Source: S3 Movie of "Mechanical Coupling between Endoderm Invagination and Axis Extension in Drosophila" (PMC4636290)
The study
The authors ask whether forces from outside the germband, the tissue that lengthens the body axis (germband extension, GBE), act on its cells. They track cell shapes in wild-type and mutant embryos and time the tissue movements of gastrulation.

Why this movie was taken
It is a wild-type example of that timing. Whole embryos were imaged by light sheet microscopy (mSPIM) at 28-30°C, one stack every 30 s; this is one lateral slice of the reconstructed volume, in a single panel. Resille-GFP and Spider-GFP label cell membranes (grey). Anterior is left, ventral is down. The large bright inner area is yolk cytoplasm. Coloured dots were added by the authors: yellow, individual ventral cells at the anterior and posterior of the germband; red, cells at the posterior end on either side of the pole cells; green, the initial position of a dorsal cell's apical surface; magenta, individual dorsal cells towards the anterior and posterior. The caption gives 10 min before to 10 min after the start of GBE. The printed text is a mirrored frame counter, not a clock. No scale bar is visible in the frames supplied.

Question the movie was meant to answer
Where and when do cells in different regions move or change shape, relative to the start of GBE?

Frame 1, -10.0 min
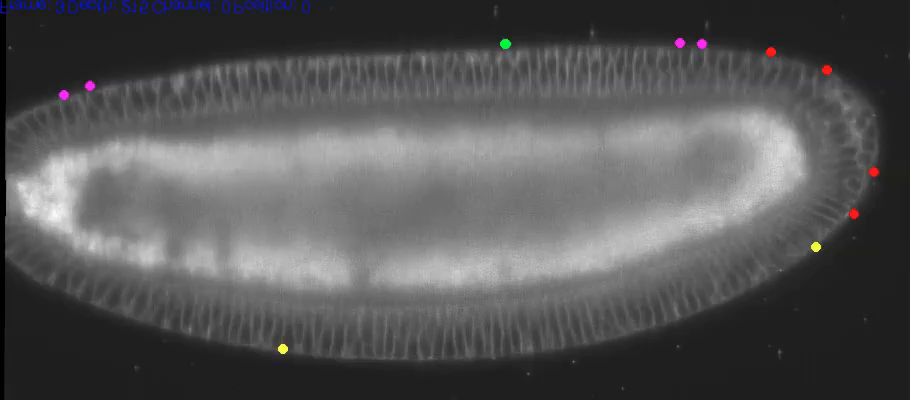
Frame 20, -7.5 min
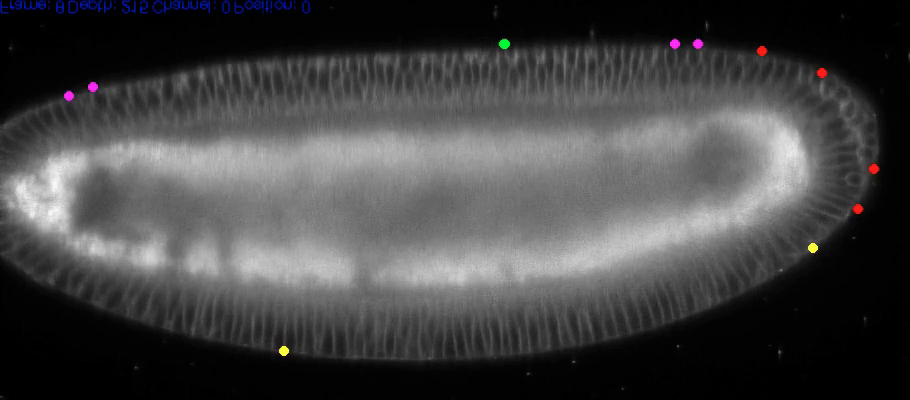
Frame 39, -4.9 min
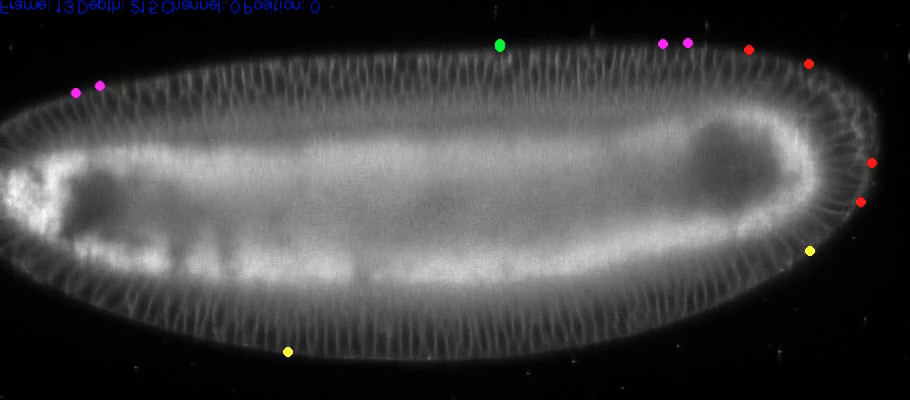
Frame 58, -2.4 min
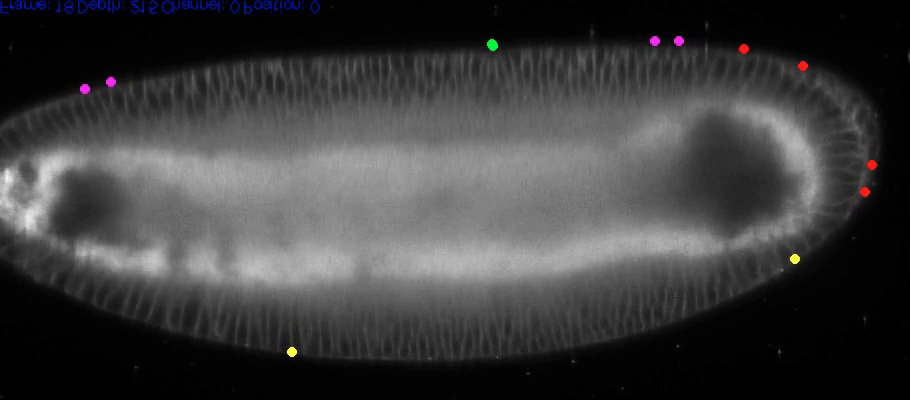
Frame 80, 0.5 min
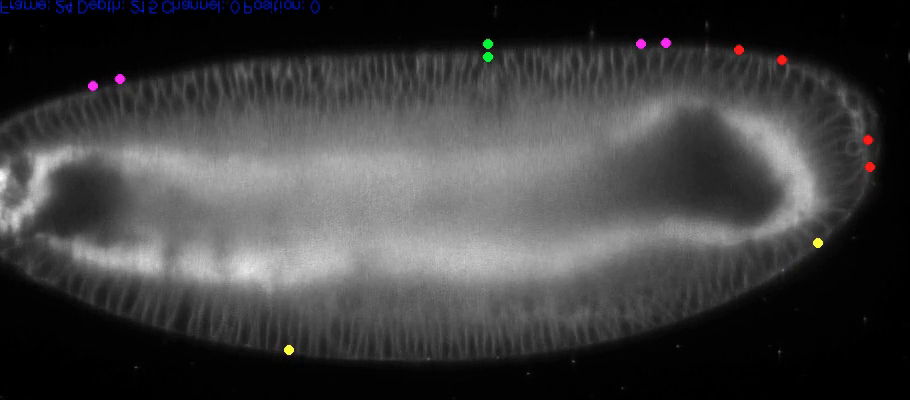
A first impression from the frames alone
The future midgut narrows at its ventral flank first and its dorsal flank second, while the patch carrying the pole cells barely shortens. Seen: the marked pair just ventral to the pole cells closes by roughly 35-40%, mostly between about -4.4 and -2.4 min, then nearly stalls. The pair just dorsal to them keeps its spacing until about -2 min, then nearly halves by 2.0 min. The straight-line distance across the pole-cell patch changes by only a few percent up to 1.3 min. Established: posterior midgut constriction starts in the primordium, and in other work myosin activation later spreads anteriorly as a wave. Inference: constriction may start off-centre, or run ventral to dorsal, with the pole-cell patch carried passively at first. Alternatively the ventral narrowing is compression or tilting of cells against the moving primordium, and a chord could hide a change in arc length.

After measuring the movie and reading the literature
Marks narrow below germ cells before above
In one slice of one fruit-fly embryo, a marked stretch of surface just below the germ cells at the rear narrows about three minutes before the marked stretch above them, but whether this means the future gut starts constricting on its lower side is untested.

The tests that would decide this finding, apical areas in 3D with myosin in several embryos, cannot be run on these files. Everything below is one slice of one embryo.

At the rear of the fly embryo the future midgut constricts its outer surface and folds inward. The source paper gives one onset time per embryo. The question is whether the flanks below and above the pole cells start together.

The authors' marks say they do not. The ventral pair holds about 45 px, begins closing faster near -5 min and reaches 24 px at 0 min. The dorsal pair stays near 62 px until -2.2 min and falls to 34 px by 2 min. The lag of about 3 min is larger than the jitter of the marks. The patch with the pole cells does not merely hold its length; its chord grows about 12% before -1.5 min, then partly returns.

Whether the ventral closing is apical constriction is less certain. The cell count between the marks stays at about three, and the lowest wall tilts into a wedge-like shape. The strip ventral to the pair doubles, to an unchecked yellow mark, which argues against compression. But other measurements go against a simple reading. Walls slide under the upper ventral mark. Walls 12-20 px deep move apart, and the blurred zone above them is partly covered by the marks. A round body between the marks shrinks or leaves focus, and about half of the closing is on its side. I therefore hold constriction at about even odds.

The dorsal delay has an ordinary candidate explanation. Those cells end up near the anterior lip of the depression. They may be the primordium's edge, or tissue recruited by the known anterior spread, which I could not read about directly. Dorsal contraction may also keep that flank open. A true ventral-to-dorsal order inside the primordium is possible, not shown.

The paper prints the pattern without remark: Fig 4E/E' shows the ventral pair narrowing and the dorsal pair hardly changed, with an inset of the ventral pair only. That is the same data, not a repeat. Mitrossilis and colleagues report stretching of ventral posterior cells by the mesoderm, which resembles the stretch here. Its role is untested. In twi embryos onset is only about 1 min later on average (3 against 3, overlapping), so that comparison is weak either way.

What is left as new is small: separate timing for two flanks in one embryo. No other opened movie shows this view (0 of 2).

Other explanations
1. Mark placement or out-of-plane movement makes much of the ventral closing (0.25). For: walls slide under the upper dot; the round body's change coincides. Against: smooth marks, about constant cell count.
2. Passive tilt or compression of the ventral flank (0.2). For: tilt is real. Against compression: the neighbouring ventral strip lengthens 50 to 101 px, though that strip's yellow mark is unchecked.
3. The dorsal delay is only the primordium's edge or the known anterior spread (0.5; compatible with the best explanation). For: at 2-3 min these cells lie at x 728-760, near where the depression's anterior lip forms, about x 710-740 (by eye). This would explain the order with no dorsal-ventral order inside the primordium.
4. Dorsal contraction holds the dorsal flank open (0.35, not exclusive). For: dorsal dots travel about 25 px anteriorly from -10 to -4 min without narrowing, while the pole-cell patch lengthens. Not tested.

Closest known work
Nearest opened: PMC4636290 (source). Same dots and same order are visible in Fig 4E/E'. Left as new: only the separate timing of the two flanks (lag about 3 min, n = 1) and the 12% lengthening between them.
PMC5264015 (Mitrossilis 2017, opened in passages): mesoderm constriction stretches ventral posterior endoderm cells around the time endoderm myosin accumulates; stretching rescues myosin in ventral and dorsal endoderm. Same kind of ventral stretch; no ventral-then-dorsal order in the passages read.
PMC12478147 (hindgut ring model 2025, opened in passages): inner contours shrink before outer; different tissue and question.
PMC7054018 (review, opened in passages): Fog-driven invagination and mechanical relay; no flank order seen.
PMC4846315 (opened in passages): embryo-scale light sheet to the start of midgut displacement; no flank order seen.
PMC8985608 (Bailles 2019, tried, not open): anterior wave, known to me from recall only.
Sweeton 1991 and Costa 1994, classic accounts, were not read and may describe the order.

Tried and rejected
Automated arc tracing under the pole cells: too noisy to use. Kymograph at 7-12 px depth: contaminated by the dots, so 12-20 px and zoomed strips were used, which did not cleanly confirm the dots. S8 as a myosin test: unsuitable view and mutant, no support. Display: a contrast jump near frame 16 and held stacks do not affect dot spacing. Nine literature searches found no paper on flank order.

